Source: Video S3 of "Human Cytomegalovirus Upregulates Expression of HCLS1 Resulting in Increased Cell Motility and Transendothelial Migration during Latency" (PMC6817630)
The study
The authors use primary human CD14+ monocytes to study how latent infection with human cytomegalovirus affects the host cell, focusing on HCLS1, a cortactin homolog of blood-lineage cells that binds F-actin, and on cell movement.

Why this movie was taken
It belongs to a test of HCLS1 alone, without virus. Monocytes were electroporated with a plasmid for HCLS1-GFP, or GFP alone as the control (Video S2), and followed by Cellomics time-lapse imaging at 24 h after electroporation. Green marks cells expressing the GFP construct; the rest of the field, tinted green-blue, appears to be a transmitted-light image overlaid with the green channel. Single panel, 28 frames. Frame interval, total duration and scale are not given, and no clock or scale bar is visible in the frames supplied. The file was matched to Video S3 by file order and its green label; that it is the HCLS1-GFP movie rather than the GFP control is likely but not certain.

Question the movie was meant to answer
How does a monocyte expressing HCLS1-GFP behave over time, in position and shape, compared with one expressing GFP alone?

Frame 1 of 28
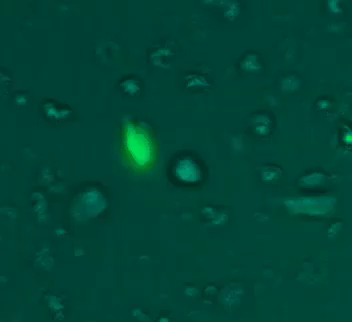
Primary human CD14+ monocytes are resting on a culture surface one day after electroporation, and one cell near the middle of the field makes the GFP construct strongly, most likely HCLS1-GFP. In other work, human monocytes on flat surfaces move by remodelling broad actin-rich protrusions over a small contact area, at about 4 µm/min toward chemoattractant, and myosin contraction raises their speed without being essential (PMC4848558). HCLS1 binds F-actin and the Arp2/3 complex and stabilises filament branches; removing it from natural killer cells slowed or sped their crawling depending on stimulation (PMC4344232), so extra HCLS1 could shift movement either way. The movie tests this without virus, against cells carrying GFP alone.

The expressing cell is already polarised: its body is elongated, about one and a half times as long as wide, broad at one end and drawn into a narrow taper at the other, with a faint unlabelled lobe beside the taper. The taper could be a retracting tail or a thin protrusion, and only movement will tell which end leads. The signal fills the cell body and looks nearly saturated, so it reports expression and outline, not where HCLS1 sits on actin. Only one other clear GFP-positive spot appears, at the field's edge, consistent with few cells expressing the plasmid. Unlabelled neighbours range from rounded and refractile to flattened or elongated; small, ragged ones are probably damaged cells or fragments, as electroporation is hard on monocytes.

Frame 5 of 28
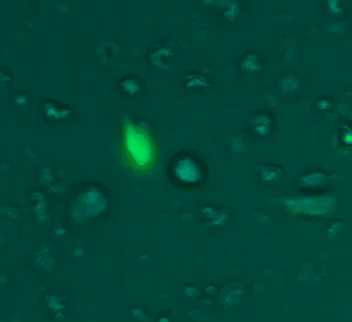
The HCLS1-GFP monocyte, as it most likely is, has not visibly moved or reshaped. Its broad end and taper keep the same outline and the same place beside the rounded neighbour, so neither end has yet shown itself as the front. A polarised shape alone is not evidence of crawling, since a monocyte can stay elongated while its adhesions hold both ends.

The unlabelled neighbours, including the flattened and elongated ones, are equally still, and even the fine grain of the empty background is nearly unchanged, which separate exposures would not give. These frames are therefore probably one recorded time point shown repeatedly. The stillness then says nothing about whether the cells are quiet or motile, and nothing about HCLS1.

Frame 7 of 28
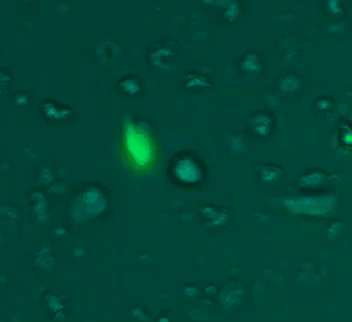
The expressing monocyte still holds its position and polarised outline, with the taper and broad end unchanged beside the rounded neighbour, and the unlabelled cells have not moved, reshaped or shifted their internal texture. Migrating human monocytes elsewhere rapidly remodel and resorb their protrusions (PMC4848558), and a living cell held by adhesions would still be expected to ruffle or stir its granules. A field frozen down to its background grain is better explained by one recorded time point held on screen than by resting on stable adhesions. The polarised shape is thus a single snapshot: which end leads, whether the cell is motile, and whether HCLS1 matters cannot be read from it.

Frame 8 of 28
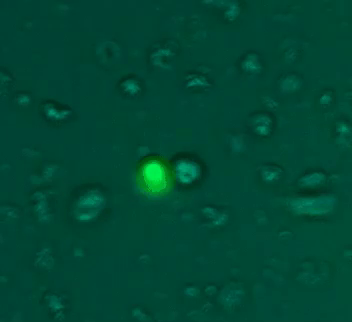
The expressing monocyte has moved by about seven tenths of its length, roughly along its long axis toward its broad end, and has drawn its taper into a compact, nearly round body that now abuts the rounded neighbour. Most unlabelled cells kept their places, so the field did not shift. This fits a crawling cell whose broad end led and whose taper was the rear, with myosin probably helping to pull the tail in. Loosening and drifting while rounding up remains possible: several small unlabelled bodies elsewhere have vanished at this same step, as has the GFP-positive spot at the field's edge, so loosely attached material was on the move.

A small pale body now lies just behind the cell, on the side its taper had occupied. The pale lobe that sat beside the taper is gone from its earlier place, so the cell may have drawn a fragment along with its rear; debris it had been covering is the alternative. The contact with the neighbour could be chance, and no adhesion between them can be seen. So abrupt a change across the field supports reading the earlier stillness as one held time point. The move shows that this cell changed place, not that HCLS1 drives it.

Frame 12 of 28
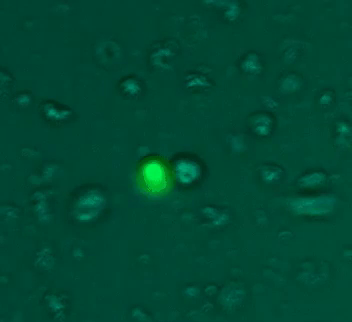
The expressing monocyte has not visibly moved or changed shape since its jump. It stays compact and nearly round against its neighbour, with no new taper or protrusion, and the unlabelled cells keep even their internal texture. Living monocytes on a surface usually show some ruffling or shifting of granules even when they are not travelling. Stillness this complete in every cell, on both sides of one abrupt change, therefore suggests that each recorded time point is being held over several frames.

If so, this interval says nothing about how long the cell stays rounded, whether it has paused after pulling in its rear, or whether contact with the neighbour has stopped it. It also means the earlier move may have unfolded over a long unseen gap, during which the cell could have crawled, turned or rounded more than once. Its speed and path cannot be read, and neither can any contribution from HCLS1.

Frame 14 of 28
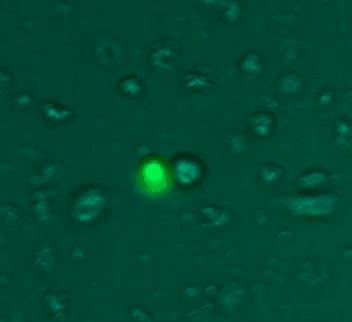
The expressing monocyte shows no visible change: it remains compact and nearly round against its neighbour, with no new protrusion or tail, and the unlabelled cells also keep their positions and internal texture. This state has now lasted seven frames, as long as the elongated state before it, which strengthens the view that each recorded time point is simply held. If that spacing continues, the whole movie samples these cells only about four times.

The rounded cell is therefore best read as a single snapshot. Single images of migrating human monocytes elsewhere are often compact, alternating with fan and comma shapes (PMC4848558), so this cell could be caught between protrusions; it could equally have loosened its grip on the surface. A new front or tail at the next change would favour a crawling cell, whereas roundness with so few samples would leave both readings open. Neither can yet be tied to HCLS1.

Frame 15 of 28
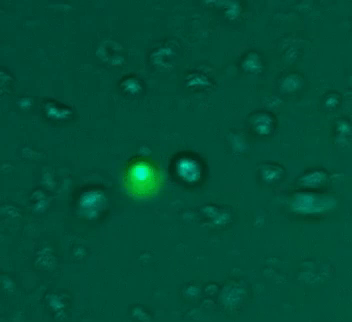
The expressing monocyte has separated from its rounded neighbour, moving about a third of its own width and leaving a clear gap. It did not continue along its first path but turned by roughly 110 degrees, so its movement shows no persistent direction so far. The neighbour barely moved, so the apparent contact was temporary, and any adhesion between them was weak enough to break. The expressing cell is still round, with no visible new front or tail. That fits a weakly gripping cell being nudged or drifting, but does not argue against active movement: migrating human monocytes elsewhere are compact in many single images (PMC4848558), and a protrusion could have come and gone in the unseen gap. Its small bright core is probably transmitted light focused by a thick, domed cell, not HCLS1 gathering on actin.

The large unlabelled cell on its other side has also become more compact, while most others kept their places. Loss of spreading is therefore not unique to the expressing cell and cannot be credited to HCLS1. The change came after seven frames, as predicted, supporting held time points and leaving the cell's speed unknown.

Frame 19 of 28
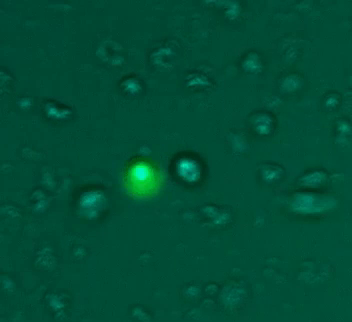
The expressing monocyte shows no visible change since it parted from its neighbour: it stays round, with the gap still open and no new front or tail. The unlabelled cells also keep their places and internal texture, as expected if this is one held time point, so the stillness does not show that the cell has stopped moving.

The cell's state in this snapshot is still informative. Its GFP outline stays smooth and about as large as at the start, and its signal has changed little across the recorded changes, so gross rupture is unlikely; a partial leak could go unseen in a near-saturated signal, and HCLS1-GFP held on F-actin might leave more slowly than free GFP. Rounding therefore more likely reflects a change in spreading, through weaker adhesion, cortical myosin tension or a normal compact phase of movement, than lysis, although early apoptosis can also round a cell while its membrane holds. Whether the cell can rebuild an actin-rich front, and whether HCLS1 affects that, cannot be read from this snapshot.

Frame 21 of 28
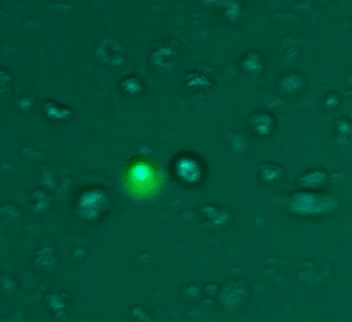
The expressing monocyte shows no visible change: it stays round and separate from its neighbour, without a front or tail, and the unlabelled cells also hold their places and texture. This third state has now lasted seven frames, like the two before it, so it is best read as one held time point, not as a pause in migration.

The separation in this snapshot still bears on how the cell moved. Its equally rounded neighbour barely shifted while the expressing cell pulled away, which argues against fluid flow sweeping all rounded cells along. The expressing cell may have moved itself, with short-lived protrusions that were retracted between snapshots, or it may simply grip the surface less well than its neighbour and have been nudged. A single displacement cannot separate these, and with one expressing cell to follow, neither can be assigned to HCLS1.

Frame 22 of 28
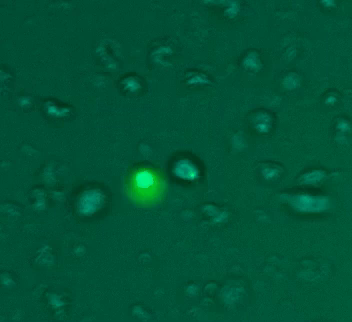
The expressing monocyte has shifted again, by about a quarter of its width, and is still round with no visible front or tail. It turned by roughly a right angle once more, and a pale fragment beside it stayed put while most unlabelled cells barely moved, so the shift is the cell's own and not the field's. Three moves in three different directions give no sign of sustained, directed crawling between snapshots. A weakly adherent cell jostling or drifting fits, but so does an actively wandering monocyte sampled too rarely to show its protrusions. The broader bright core probably remains a thick-cell optical overlap.

The rounded neighbour has become more oval and now carries a small GFP-channel spot at its edge facing away from the expressing cell. New expression would be expected to fill the cell, so this is more likely a fragment stuck to it or engulfed, since monocytes are phagocytic, or an autofluorescent granule. Transfer during their earlier contact is only a guess. The nearby large unlabelled cell is also a compact oval, so loss of spreading still cannot be credited to HCLS1.

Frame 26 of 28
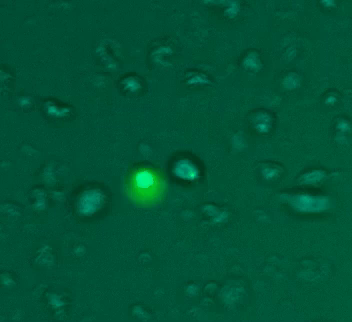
The expressing monocyte shows no visible change: it stays round and apart from its neighbour, with no visible front or tail, and the unlabelled cells keep their places and texture. Even the background grain is repeated, as expected for a fourth held time point, so the stillness does not show that the cell has settled. The GFP-channel spot on the neighbour also stays put, but within one held image that cannot tell a stuck or engulfed fragment from an autofluorescent granule.

Only net shifts across gaps of unknown length are visible, and a cell that wandered and doubled back would also show small ones, so their size cannot decide between crawling and drift. The firmer finding is that the cell lost its polarised shape after the first state and was round in all three later ones. Weak adhesion, declining health or compact phases of normal movement could explain this, and one cell cannot tie it to HCLS1 without the GFP-only comparison.

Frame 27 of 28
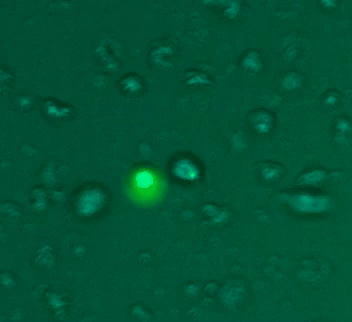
The expressing monocyte shows no visible change: it remains round and separate from its neighbour, with no front or tail, and the unlabelled cells keep their places and texture. This is the sixth frame of the fourth state, one time point being held, so it does not show that the cell has stopped moving or settled.

The cell keeps a smooth, filled outline of the same size as when it first rounded, so gross rupture is unlikely, but a near-saturated GFP signal cannot exclude partial leakage or early apoptosis, and its health is not established. Whether its rounding is reversible, and whether HCLS1 contributes to it, remain open.

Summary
Monocytes move by coupling actin protrusion to adhesion and retraction of the rear, and in single images of migrating cells they are often compact (PMC4848558). HCLS1 binds F-actin and Arp2/3 and stabilises filament branches (PMC4344232). One monocyte here expressed the construct brightly, most likely HCLS1-GFP. No clock is shown, and the movie holds four recorded time points for seven frames each: even the background grain repeats within a state.

In frames 1–7 the cell was elongated, with a taper. By frame 8 it had moved about seven tenths of its length toward its broad end, become nearly round and met a rounded neighbour. By frame 15 it had turned by roughly 110 degrees and separated by about a third of its width while the neighbour barely shifted. By frame 22 it had turned by about a right angle and shifted by about a quarter of its width. It stayed round to the end, with no visible front or tail. Most unlabelled cells kept their places, though several small bodies vanished at frame 8. The first step fits crawling with rear retraction, but loosening and drift remain possible. The later rounding could reflect weak adhesion, cortical tension, declining health or compact phases of normal movement.

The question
The movie answers this partly. It shows that a monocyte making the construct changes position and shape: it starts elongated (frames 1–7), relocates and rounds (frame 8), leaves its neighbour (frame 15), then shifts again (frame 22). Its net displacement was about one rounded-cell diameter, more than most unlabelled cells, and its three steps had no common direction. It does not show whether HCLS1 caused this: there is one clear expressing cell, and the construct's identity is likely but not certain. Two other movies of the study are also four held images of one labelled cell. One cell stays nearly round and shifts by about 0.1 of its diameter per step; the other changes shape and shifts by 0.3–0.6. Which, if either, is the GFP-only control is not stated, and they have no visible field to correct for drift, so they cannot serve as the comparison. Four snapshots without times or scale give net displacement only, not speed, path or protrusion dynamics, and the near-saturated signal cannot place HCLS1 on actin.

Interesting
1. A pale, unlabelled body lies just behind the expressing cell at frame 8, where the cell had been, and stays there to the end as the cell moves on. In frames 1–7 a faint lobe sat beside the taper, and it is gone from that place afterwards. The cell may have dragged a fragment with its rear and then shed it, or left a torn tail, but debris it had been covering is also plausible. Confidence is low. A membrane dye with frequent high-resolution imaging would test this.

2. The neighbour carries a small GFP-channel spot from frame 22 on, absent at the three earlier time points, after its earlier contact with the expressing cell. It could be an engulfed or attached fragment, passed material or autofluorescence. The spot is clear, its origin is not. Spectral imaging, a second dye in unelectroporated cells and confocal sections would separate these.

3. The large unlabelled neighbour became more compact, clearly by frame 15, and a long flattened unlabelled cell also shrank somewhat. Shared loss of spreading could mean electroporation stress, weak substrate grip or imaging damage, not an HCLS1 effect. Confidence is moderate for the compaction and low for the cause. Unelectroporated cells, an annexin V and viability dye, lower light doses and an adhesive coating would test it.

